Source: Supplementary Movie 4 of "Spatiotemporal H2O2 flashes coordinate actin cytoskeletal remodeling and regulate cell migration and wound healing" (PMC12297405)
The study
The authors use cultured human epithelial cell lines to test what DUOX2, an enzyme that makes hydrogen peroxide (H2O2), does in actin remodelling, cell-cell connections, migration and wound closure.

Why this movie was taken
It belongs to the part on tunneling nanotubes (TNTs), thin membranous channels between cells. The movie goes through four example TNTs in turn, two in each of two lines: H661 lung cells, which lack NADPH oxidases of their own and were made to express active DUOX2 with its partner DUOXA2, and BxPC3 pancreatic cells with their natural DUOX1/2. Which line each clip shows is not labelled in the frames seen. All cells carry HyPer7-MEM, a membrane-anchored H2O2 sensor. Only its 488 nm channel is shown, not a ratio, as an intensity heatmap: blue low, red high. Live confocal imaging, one frame every 10 s. No clock is seen; playback may repeat images. Scale bar 10 µm where shown.

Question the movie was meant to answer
Where on the TNTs and the cells is the sensor signal high or low, and does this change over time?

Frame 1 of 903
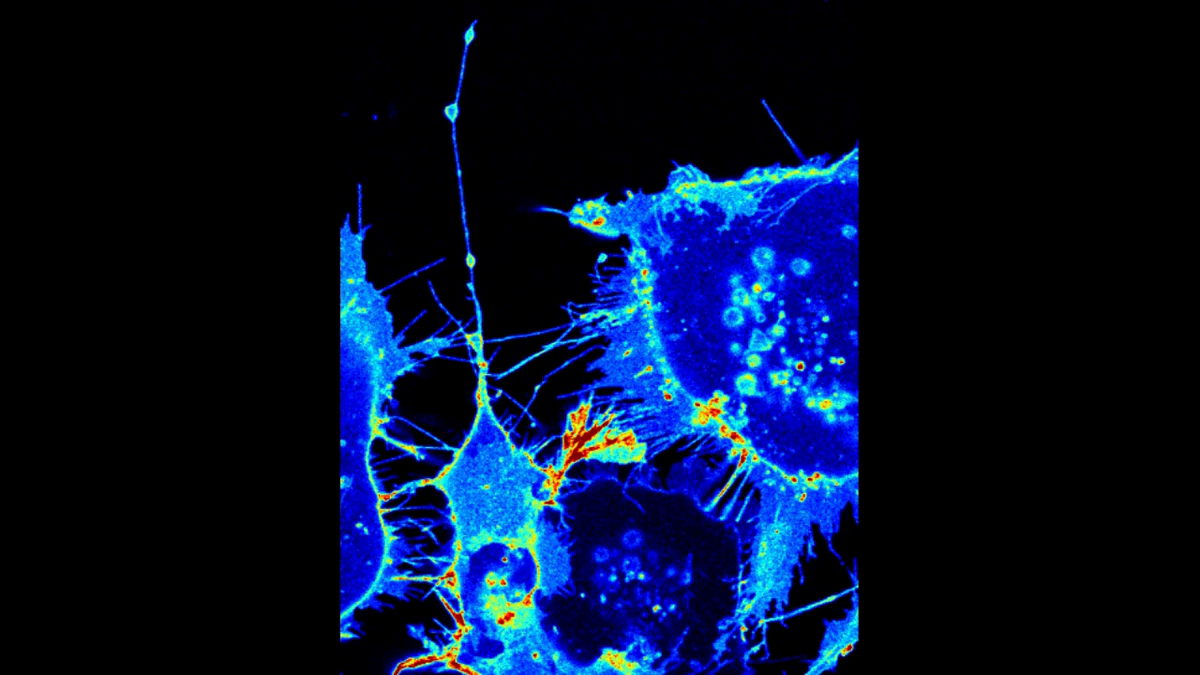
These epithelial cells, joined by thin membrane bridges, carry HyPer7-MEM on their membranes. DUOX enzymes, matured and trafficked with their DUOXA partners and activated by calcium, normally release H2O2 outside the cell. H2O2 can re-enter, partly through aquaporins, and oxidise cysteines on proteins that control actin. Oxidation of HyPer7 raises its 488 nm-excited emission, so the movie can ask whether the signal concentrates on TNTs, at their bases or on cell bodies, and whether it shifts. Without a ratio, sensor density and folded membrane also raise it.

At the start, the signal is strongly uneven. A narrow cell sends out a long process with swellings along it, possibly carrying cargo; its far end meets no visible cell, so it is not yet a proven TNT. Shorter fibres span the gaps to both neighbours, and some could be retraction fibres or filopodia. The process is moderate along its shaft and higher at its base. The strongest signal lies in a ribbed, fan-shaped protrusion beside this cell, probably a ruffle with actin bundles, and in patches along the contacts, while broad lamellae stay lower. Ring-shaped vesicles inside the cells suggest internalised sensor-bearing membrane. One frame cannot show whether these hot spots persist.

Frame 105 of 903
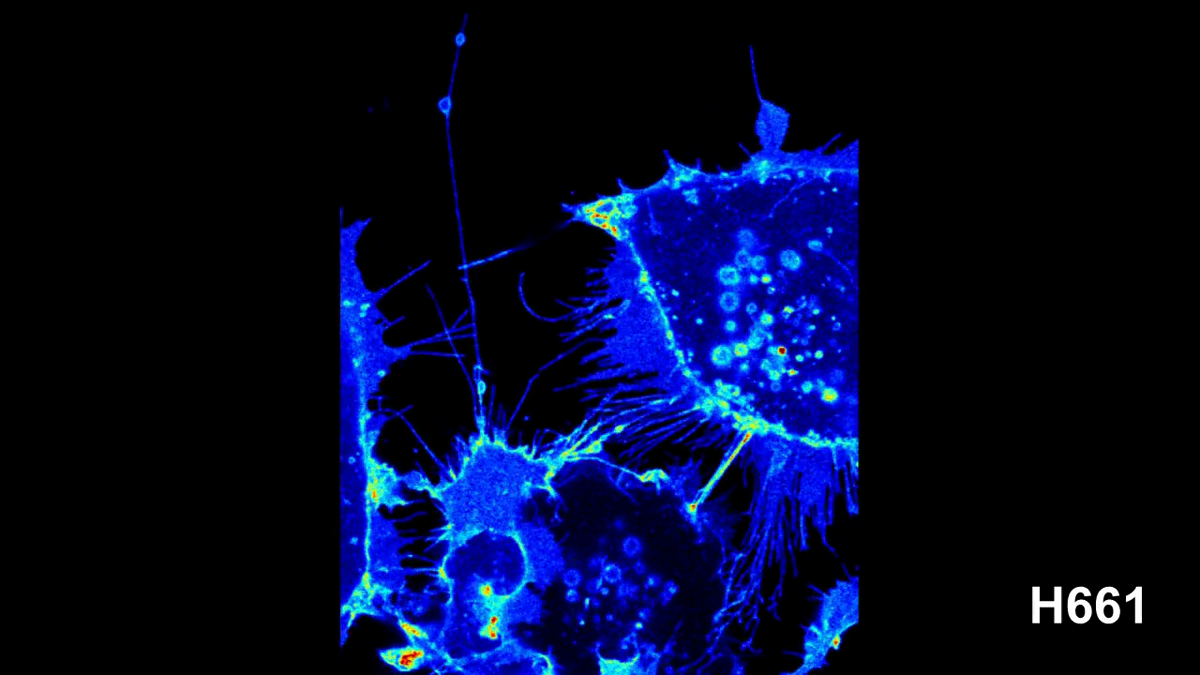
The label identifies these as H661 cells, so their NADPH-oxidase H2O2 would come from the introduced DUOX2/DUOXA2. The narrow cell pushes its ruffle toward the right-hand neighbour; the fan then thins into long fibres that reach that cell's edge, probably as actin bundles outlast the membrane sheet between them. HyPer7-MEM signal stays high along these fibres at first, then fades, so this hot spot was transient. A nearby strand to the dim cell below becomes one of the strongest structures left.

Along the long process, the lowest of the three clear swellings travels toward the cell body, faster late on, while the outer two barely move. This suggests inward transport of membrane or cargo. The swellings keep about two to three times the signal of the shaft between them, so on this process the peaks lie in the swellings; their outlined, hollow look means extra membrane could account for this as well as H2O2. The tapered base meanwhile collapses into an edge bristling with short filopodia. The neighbour's corner protrusion repeatedly sends out a fibre that reaches or crosses the process.

Signal falls on shafts and lamellae alike, which could be bleaching as easily as less oxidation.

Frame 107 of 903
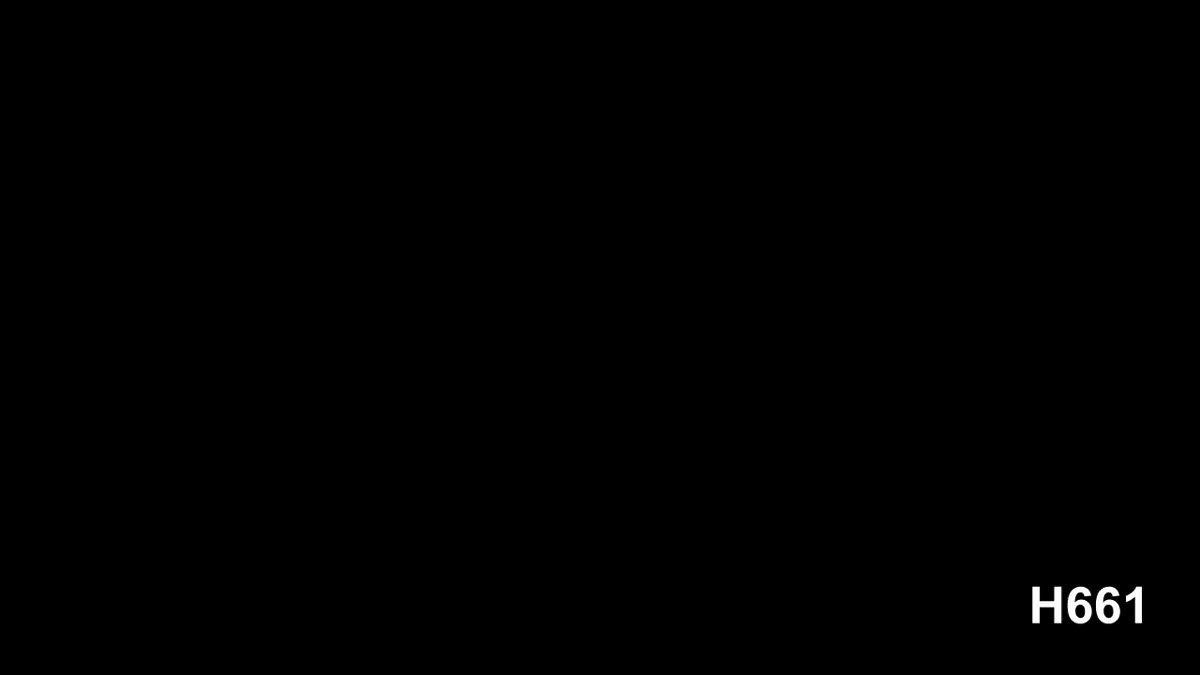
The cells have not lost their H2O2 signal here: the first H661 clip has ended, and the blank frame is a break before the next example, so it says nothing about sensor oxidation or TNT survival.

At the last view, the HyPer7-MEM signal was still patchy. The short, straight strand joining the large cell to the dim cell was high along most of its length and highest toward its two ends, whereas the long process was low along its shaft. Thin bridges in one field therefore differ, perhaps because DUOX2-derived H2O2 builds up locally, or because the strand is thicker or holds more sensor per pixel. The folded corner of the large cell and some of its internal vesicles were also high, so strong signal was not unique to bridges. The next clip can test whether high ends recur.

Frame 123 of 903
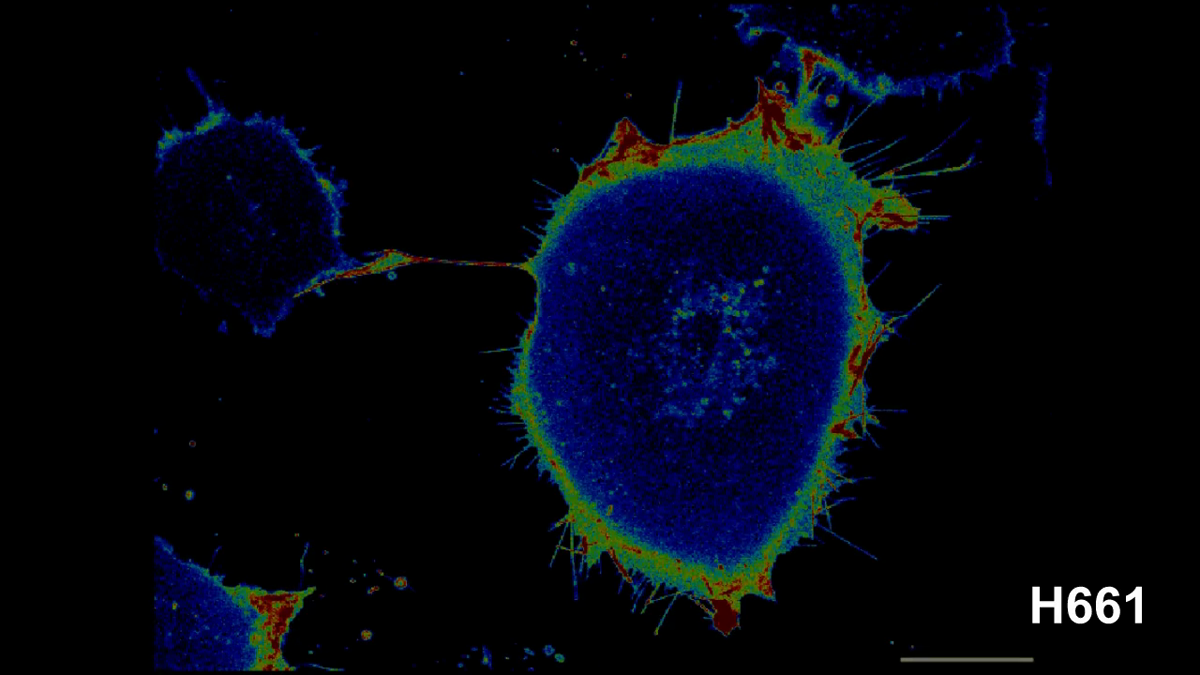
A second H661 pair now shows a clearer TNT candidate: a taut strand, about 8 µm along its thin part, joins a large cell to a flared junction lying close against a dim neighbour, and draws the large cell's edge into a small cone, as expected under tension. HyPer7-MEM is high along the shaft and along the edges of the flare, but only moderate at the cone, so high ends do not simply recur. The strand far outshines the neighbour's own membrane. Local DUOX2-derived H2O2 could explain this, but so could membrane supplied by the brighter, perhaps higher-expressing, large cell.

The large cell's signal peaks in pointed ruffles around its rim, where folded membrane adds to any oxidation, while most of its filopodia are weaker. Vesicles cluster around a dark central spot, probably endosomes or Golgi near the centrosome. The overall brightening is the clip fading in, not sensor oxidation, and the bridge and cell outline hold steady.

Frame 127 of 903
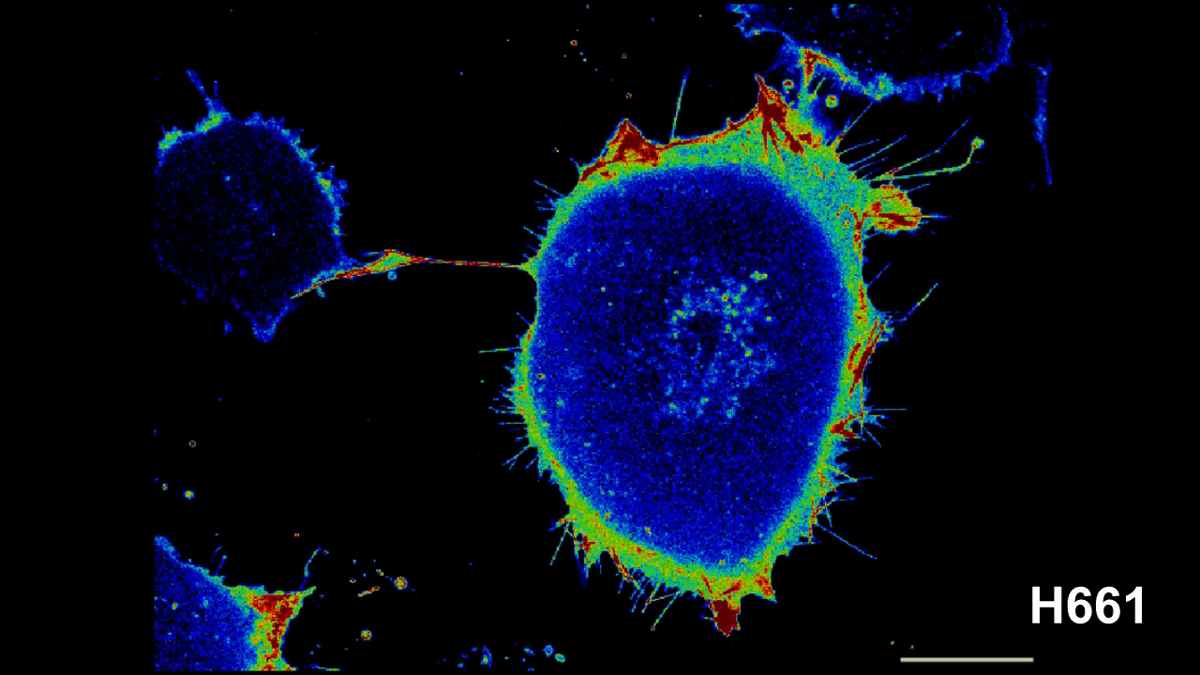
The large H661 cell remodels its rim while its bridge to the dim neighbour stays put, so the actin here works on two timescales. Within what is probably tens of seconds, a long filopodium on the upper right side bends outward and now ends in a small knob, perhaps a curled tip or a bead of membrane. The ruffle just below it rounds out, and the ribs in the ruffle on the upper edge rearrange, as expected if actin assembly and retrograde flow keep reshaping these sheets.

The bridge keeps its length, its straight course and the small cone at its base, which fits a stable, tensioned link. Its HyPer7-MEM signal stays high along the shaft and flared end, and moderate at the cone. The general brightening is the end of the fade-in, so it shows no H2O2 burst. Vesicles still surround the dark central spot, with only small shifts among them.

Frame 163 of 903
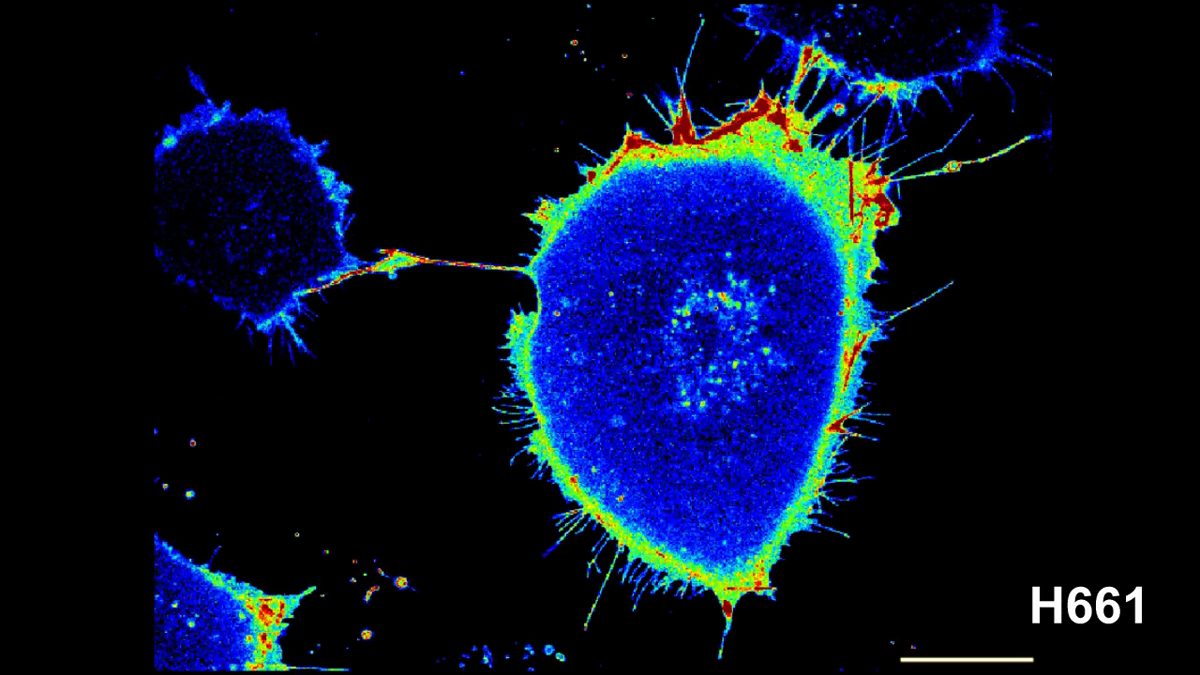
The large H661 cell keeps remodelling its rim while the bridge to the dim neighbour persists, with HyPer7-MEM still high along its shaft and flared end. Elsewhere, hot spots come and go with the membrane's shape. A pointed, high-signal spike forms midway through the interval around the base of an existing filopodium on the upper edge, as the peak beside it flattens. The ruffle on the upper right folds back and leaves a straight, bright crease, while the lower tip narrows into a thin fibre. Stacked membrane probably contributes much of this signal, though local oxidation cannot be excluded.

The knobbed filopodium lengthens early on past its knob, which then lies 2 to 3 µm nearer the cell. The knob is therefore a bead on the shaft, not a curled tip, perhaps drawn inward by retrograde flow. The fibre now reaches the edge of view, so its contact is unknown.

Beside the bridge base, a small lamella pushes out late, and the neighbour sprouts filopodia from its lower corner.

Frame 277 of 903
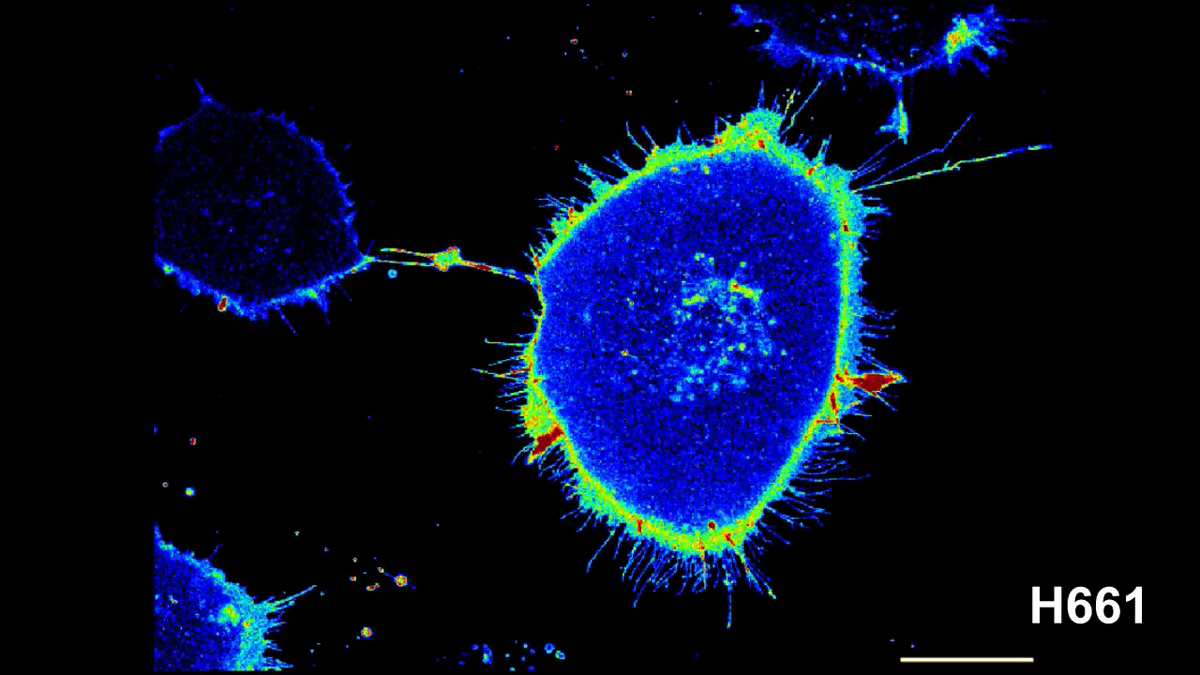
The bridge persists, but its flared junction proves to be mobile. It creeps at first, then moves faster from about the middle of the interval, covering nearly 4 µm toward the large cell, and rounds into a bead with small high-signal lobes. Two strands now run between the bead and the neighbour's side; only the lower clearly joins that cell, now at a small cone. The single shaft has shortened by about a third, to roughly 5 µm, while total span changes little, so the strand may be unzipping at a moving branch point, although membrane or cargo transport is possible. HyPer7-MEM stays high in the bead and patchily along the strands. The shaft's end at the large cell dims for a while late on and then recovers, so part of the signal change is probably this end leaving the focal plane.

The large cell shortens and rounds as its upper ruffles gradually subside into a lower-signal rim with filopodia, probably reflecting less branched-actin assembly. Late ruffles on both lower flanks show intense signal, so bleaching alone cannot explain the upper loss. Changing membrane folding fits well; local H2O2 remains possible.

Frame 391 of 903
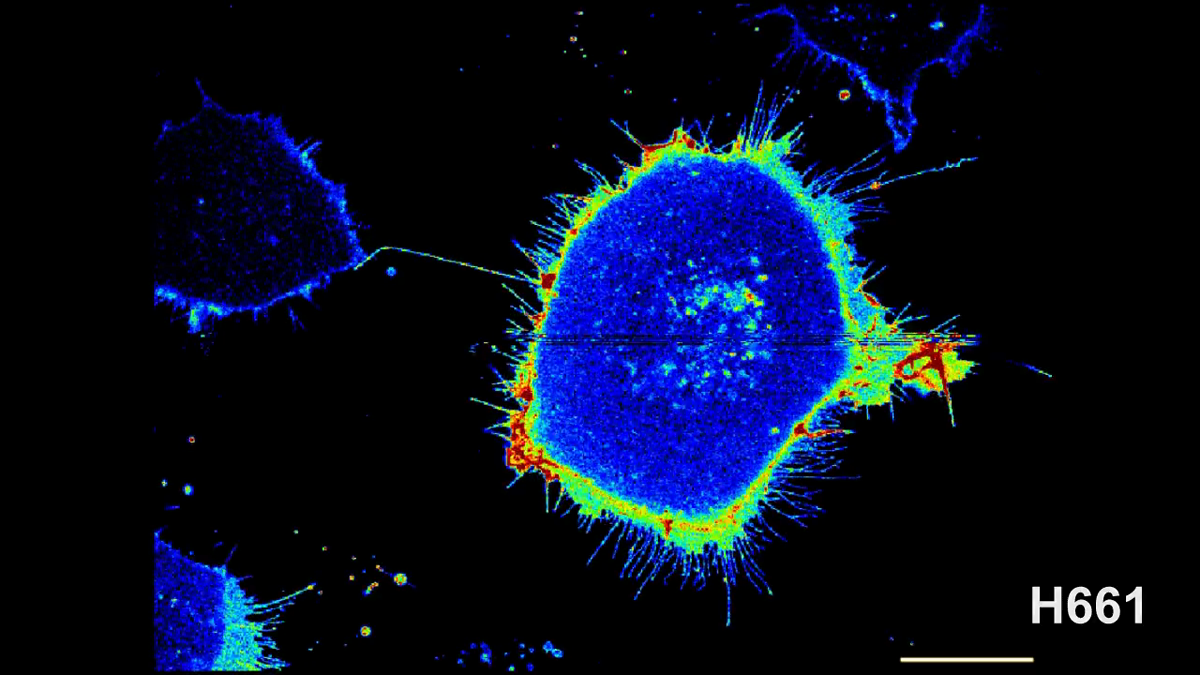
The bridge survives as its bead completes the journey, but it is remodelled. The bead's leading part slides into the large cell's edge before mid-interval and a trailing part follows. As it arrives, the lower strand, the one joined to the neighbour, abruptly disappears and leaves a short stub; the other strand then bends near that point to meet the neighbour's cone. Unzipping ending in loss of one strand fits well, with membrane drawn into the large cell alongside it. The kink probably marks a junction or substrate attachment. The single strand has only moderate HyPer7-MEM signal and the high spot is now at its base, which suggests that membrane amount supplied much of the earlier signal. After mid-interval the strand's near end fades, up to about 5 µm short of the large cell, then returns along the same line. It probably dipped out of the focal plane, although a new contact made by the cell's filopodia could also restore the link.

On the opposite flank, the intense ruffle first lengthens into a narrow, curved spike, then late on opens into a broad fan. Its thin sheet gives moderate signal while the folds stay saturated. Stacked membrane fits this, but a two-channel movie of an H661 cell from the same study shows ruffles high in the ratio too, so oxidation may contribute. Ruffling also returns to the upper rim, so its earlier subsidence was temporary.

The knobbed fibre shortens about 5 µm and its bead moves inward, so no lasting contact is evident.

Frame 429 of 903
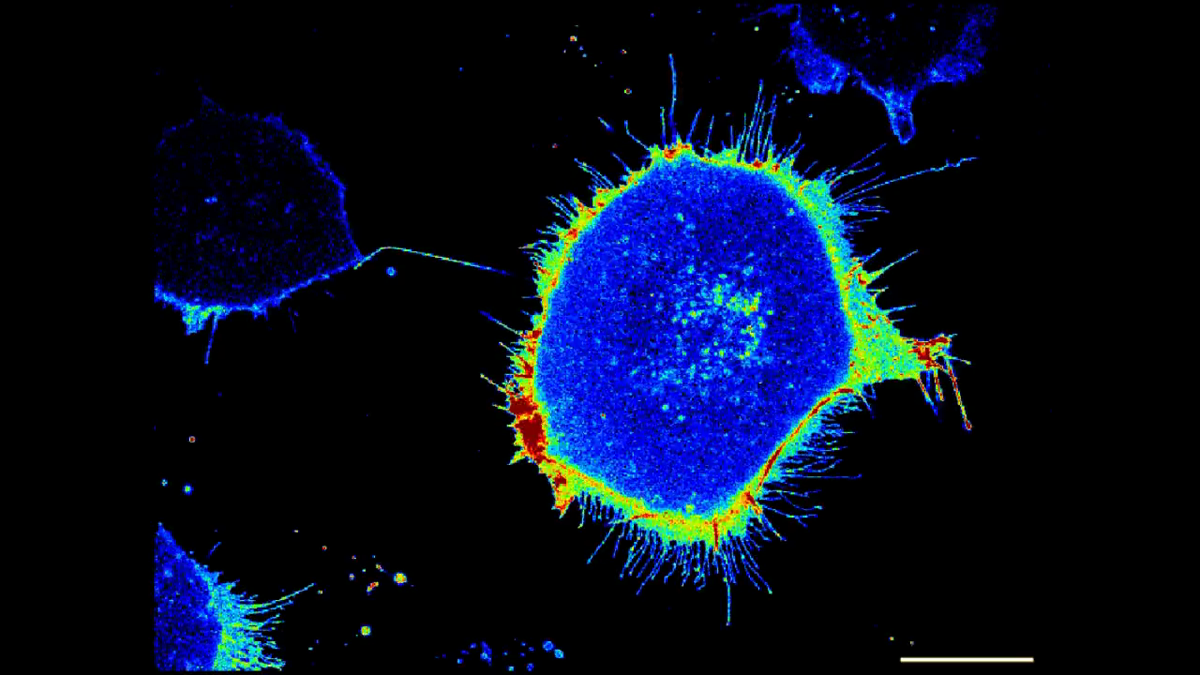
The bridge again loses its visible link to the large cell. Mid-interval its near end fades and the high HyPer7-MEM spot at its base disperses, and the visible strand now stops about 2 µm short of that cell's edge. The rest neither recoils nor straightens its kink, as a freely tensioned thread would after snapping. Because this same end faded and came back along the same line in the previous interval, tilting out of the confocal plane is the likelier reading; a break with the strand held by attachments to the substrate remains possible. One plane cannot decide.

On the opposite flank, the broad fan retracts into a narrow lamella carrying stiff spikes. A long fibre shoots from it, bends at an elbow and sweeps downward, shortening with a high-signal tip, as an unanchored protrusion would. High signal again follows folds: a crease along the concave lower edge and the thickening ruffle on the other flank.

The knobbed fibre's bead slides inward another 2 to 3 µm, then fades, while the tip stays put, so bead travel does not require shortening; retrograde actin flow is likely.

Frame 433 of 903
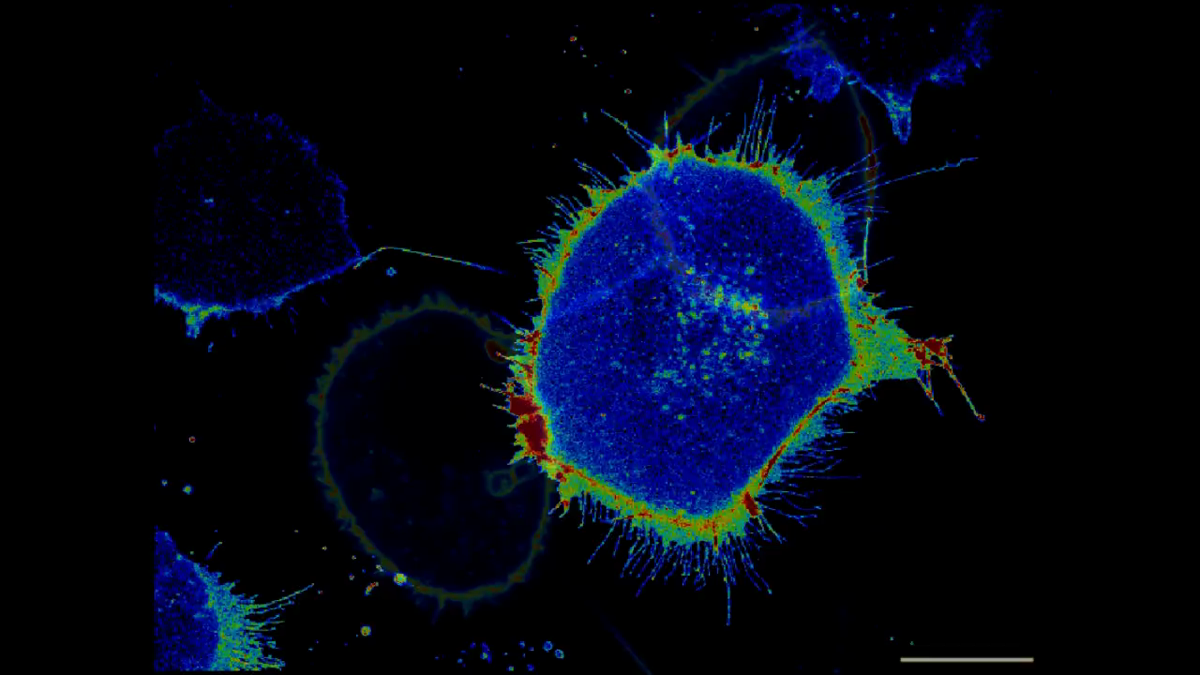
The H661 bridge ends its clip unresolved: over these last images the strand keeps its kink and its visible end still stops about 1 to 2 µm short of the large cell, without recoil or renewed contact. An end tilted out of the plane fits this, and so does a free end on a strand held by substrate attachments.

The thinnest protrusions are the quickest to change. The elbowed fibre swings its high-signal tip outward by about 1 µm, as expected if it is unanchored, while a long filopodium on the upper edge and another below the neighbour disappear from view, by retraction or by leaving the plane. The folded ruffle on the opposite flank stays high in HyPer7-MEM.

The general dimming is a cross-fade, not loss of H2O2 signal. The faint outlines crossing the large cell belong to the next example, probably BxPC3: two rounded cells with spiky rims and a faint line between them that may be their bridge.

